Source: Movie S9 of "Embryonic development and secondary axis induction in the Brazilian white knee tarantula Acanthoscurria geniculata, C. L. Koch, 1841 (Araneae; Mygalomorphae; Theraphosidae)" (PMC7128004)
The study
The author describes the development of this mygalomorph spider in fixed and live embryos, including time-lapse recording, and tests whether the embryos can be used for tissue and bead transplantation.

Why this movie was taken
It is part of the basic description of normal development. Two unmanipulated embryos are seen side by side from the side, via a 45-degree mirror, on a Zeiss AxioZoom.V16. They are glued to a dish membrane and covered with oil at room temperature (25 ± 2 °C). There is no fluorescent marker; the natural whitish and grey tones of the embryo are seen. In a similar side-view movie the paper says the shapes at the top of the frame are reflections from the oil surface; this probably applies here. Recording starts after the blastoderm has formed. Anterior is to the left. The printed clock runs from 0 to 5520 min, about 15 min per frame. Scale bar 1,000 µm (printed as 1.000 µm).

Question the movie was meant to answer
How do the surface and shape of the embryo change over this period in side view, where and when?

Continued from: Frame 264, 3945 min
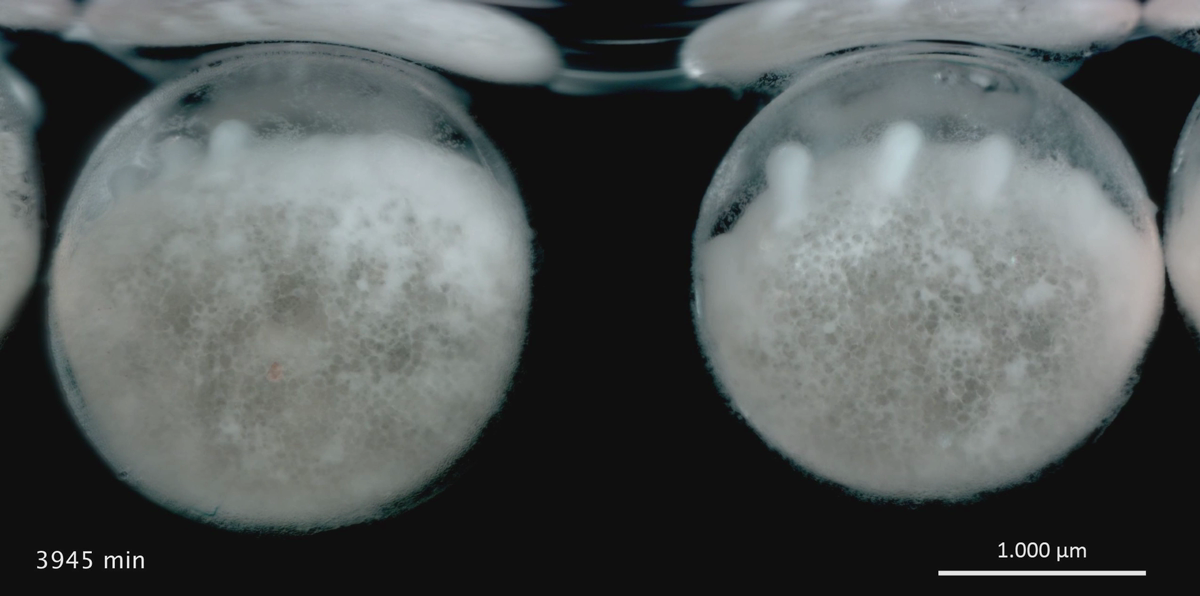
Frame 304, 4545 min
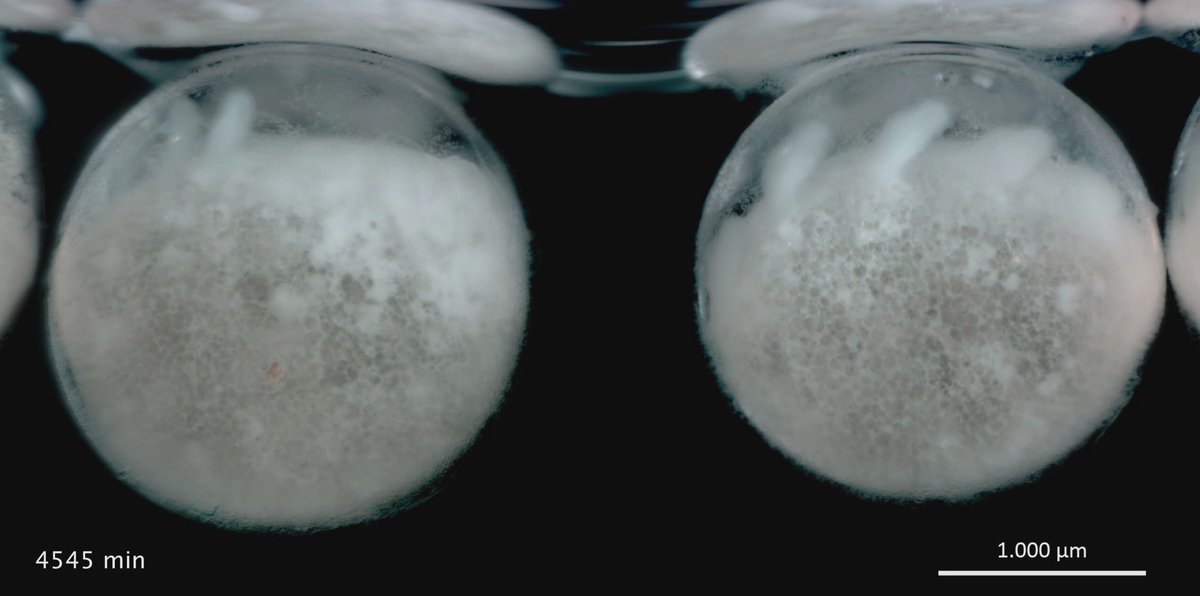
The segmental projections keep growing outward, and in both embryos they then lean posteriorly. In the right embryo all three lean progressively from about 4140 min, their tips shifting roughly 130–230 µm while the bases move much less. In the left embryo the rounded knob lengthens by about 150 µm into an upright finger, with a fainter projection rising in front of it, and leans only near 4545 min, keeping its lag of several hours.

The finger-like shapes suit limb buds, but plate-like segments seen edge-on are not excluded. The right flank's yolk drifts the same way as the tips, by about 110–130 µm, so part of the lean could come from yolk or embryo turning inside the membrane. Because the bases stay nearly in place, unequal growth of the anterior and posterior faces, or germ-band tissue shifting at the bases, probably adds to it. The left flank shows no such posterior drift.

The germ band probably also thickens at both ends in the right embryo, where tissue fills much of the anterior gap and a low swelling rises behind the third projection. Faint bands cross the left cap late, possibly further segments.

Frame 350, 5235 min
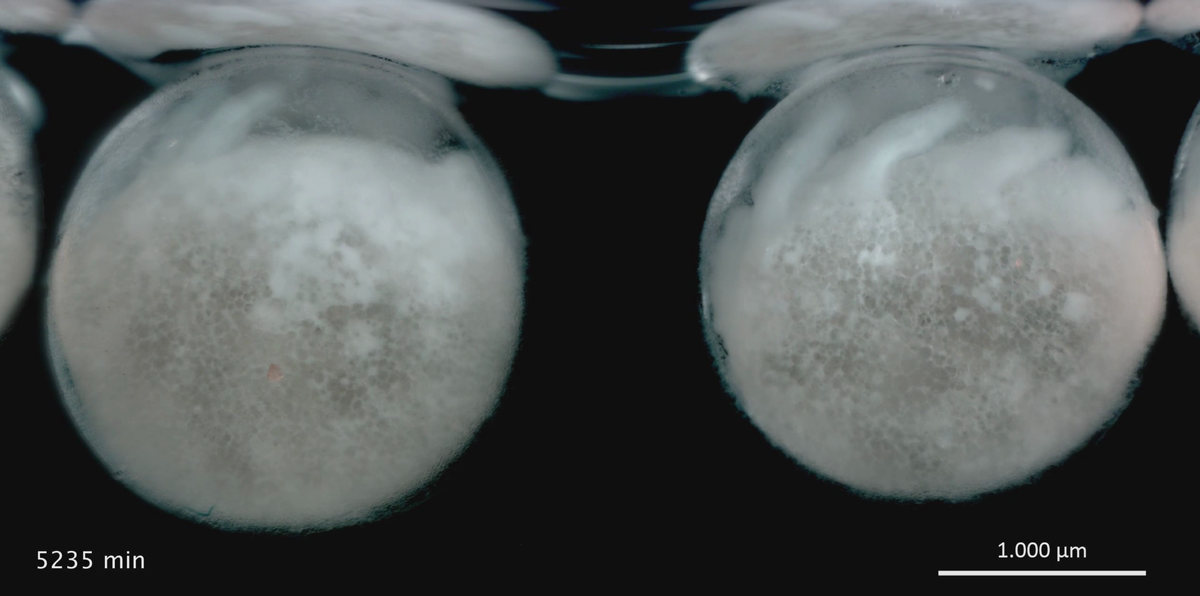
The segmental projections are now most plausibly limb buds, growing outward and bending posteriorly inside the tight perivitelline space. In the right embryo the middle one lengthens from roughly 400 to 550 µm and curves from a steep base into an oblique tip. The first also elongates, and the third extends a free, tapering tip. This shape fits unequal growth along a limb better than a stiff plate seen edge-on, though pressure from the membrane could add to the bend. The left embryo's finger leans steadily until about 4890 min, its tip shifting some 170 µm, then slows; it also blurs, so its length is uncertain.

At the left posterior shoulder, a notch deepens by 5115–5235 min and a rounded lobe stands out behind it, probably germ-band tissue folding or the rear end beginning to bulge. Pale material also spreads about 200 µm anteriorly over the left flank, while the membrane speck stays put. It could be advancing tissue or displaced yolk; the breakup of two large dark yolk bodies there shows that the yolk is still rearranging. The right embryo's posterior yolk drift nearly stops, and its patches instead sink about 50–140 µm away from the limb-bearing side, most below the middle limb.

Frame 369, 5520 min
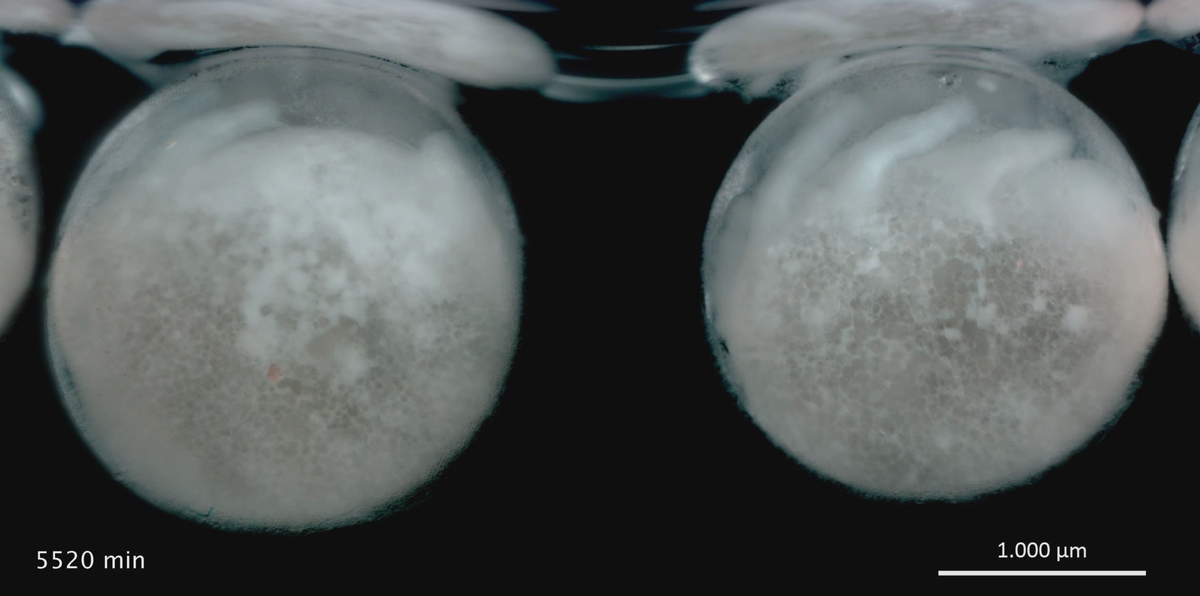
The left embryo's germ band is still reshaping, while the right one's limb buds have nearly settled. The left limb bud folds lower over the body, its tip dropping about 70 µm as the crest beneath rises by some 60 µm. Behind it, the lobe at the posterior shoulder lifts and shifts about 100 µm anteriorly, carrying its notch along. This steady advance makes an outgrowing rear end more likely than a passive fold, though a limb-bearing segment seen edge-on is possible. In the right embryo, limb tips shift less than about 80 µm, so growth or bending has slowed.

Pale patches on the left flank, with the dark spheres among them, descend roughly 100–240 µm and drift anteriorly past the fixed speck. They move as one mass, which favours displaced yolk over the advancing tissue I suggested earlier. Small spheres give way to larger, smooth yolk bodies in both embryos, probably by fusion, or because larger ones surface. By the end limb buds are present, but no splitting or inversion of the germ band is visible.

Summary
A thin cell layer around a large yolk builds the spider body by gathering on one side, breaking symmetry, condensing into a segmented band and growing limbs. Polygonal blastoderm cells first cover the flanks, and the surface rises toward the upper face. By 705 min the smooth upper rim had thickened and peaked, probably as a germ disc with its primary thickening. A bulge, probably the cumulus, then moved away from the labelled anterior over some 400–500 µm, at about 800–1100 min in the right embryo and about 1000–1500 min in the left. In other spiders its BMP signal starts dorsal field formation; here no opening or signal was visible. The flank surface then streamed anteriorly at about 1700–3000 min. In the right embryo tissue condensed into a cap with faint bands by 2955 min, and projections rose from 3210 min. The left embryo followed hours later, with a knob by 3690–3750 min. The projections, most plausibly limb buds, lengthened and leaned posteriorly, partly filling the perivitelline space by 5520 min. Yolk spheres rearranged throughout.

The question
The movie answers this partly. It shows clearly where and when the outline changes. The flattened upper face peaks (705 min), the bulge shifts posteriorly (right by about 1100 min, left by about 1500 min) and the dome rounds. Regular projections then rise from the upper, germ-band side (3540–3945 min), elongate and lean posteriorly (4545–5520 min), and a lobe grows at the left posterior shoulder (5115–5520 min). The lower outline barely changes, while the flank shows shifting cells and yolk. The identities are less certain: germ disc, cumulus and segments are inferred without markers, and dorsal field opening is not resolved. Only two embryos are seen, each from one side.

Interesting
1. The flank surface drifts toward the disc, then streams anteriorly by several hundred µm after the probable cumulus arrives; in the right embryo it later reverses and drifts posteriorly (about 3540–4545 min). Changing tissue may drag it, or the embryo or yolk may rotate inside the membrane. I am confident of the movement but not its cause. Labelling nuclei and yolk together, or removing the cumulus, would test this.

2. Yolk spheres change in apparent size. In the right embryo a honeycomb of small spheres gives way to bodies over 200 µm wide (3045 min), then a finer mosaic (3945 min), then larger spheres again. They could fuse and break up, or different layers could surface. I am moderately sure the surface changes, but not that spheres fuse; volumetric imaging of dyed yolk would tell.

3. Limb buds in both embryos lean posteriorly as the perivitelline space narrows. Unequal growth or pressure from the membrane could bend them; in the right embryo the yolk drifts the same way meanwhile, so some turning of the embryo could add to it. The lean is clear, its cause a guess. Removing the membrane and mapping cell division on both limb faces would separate these.

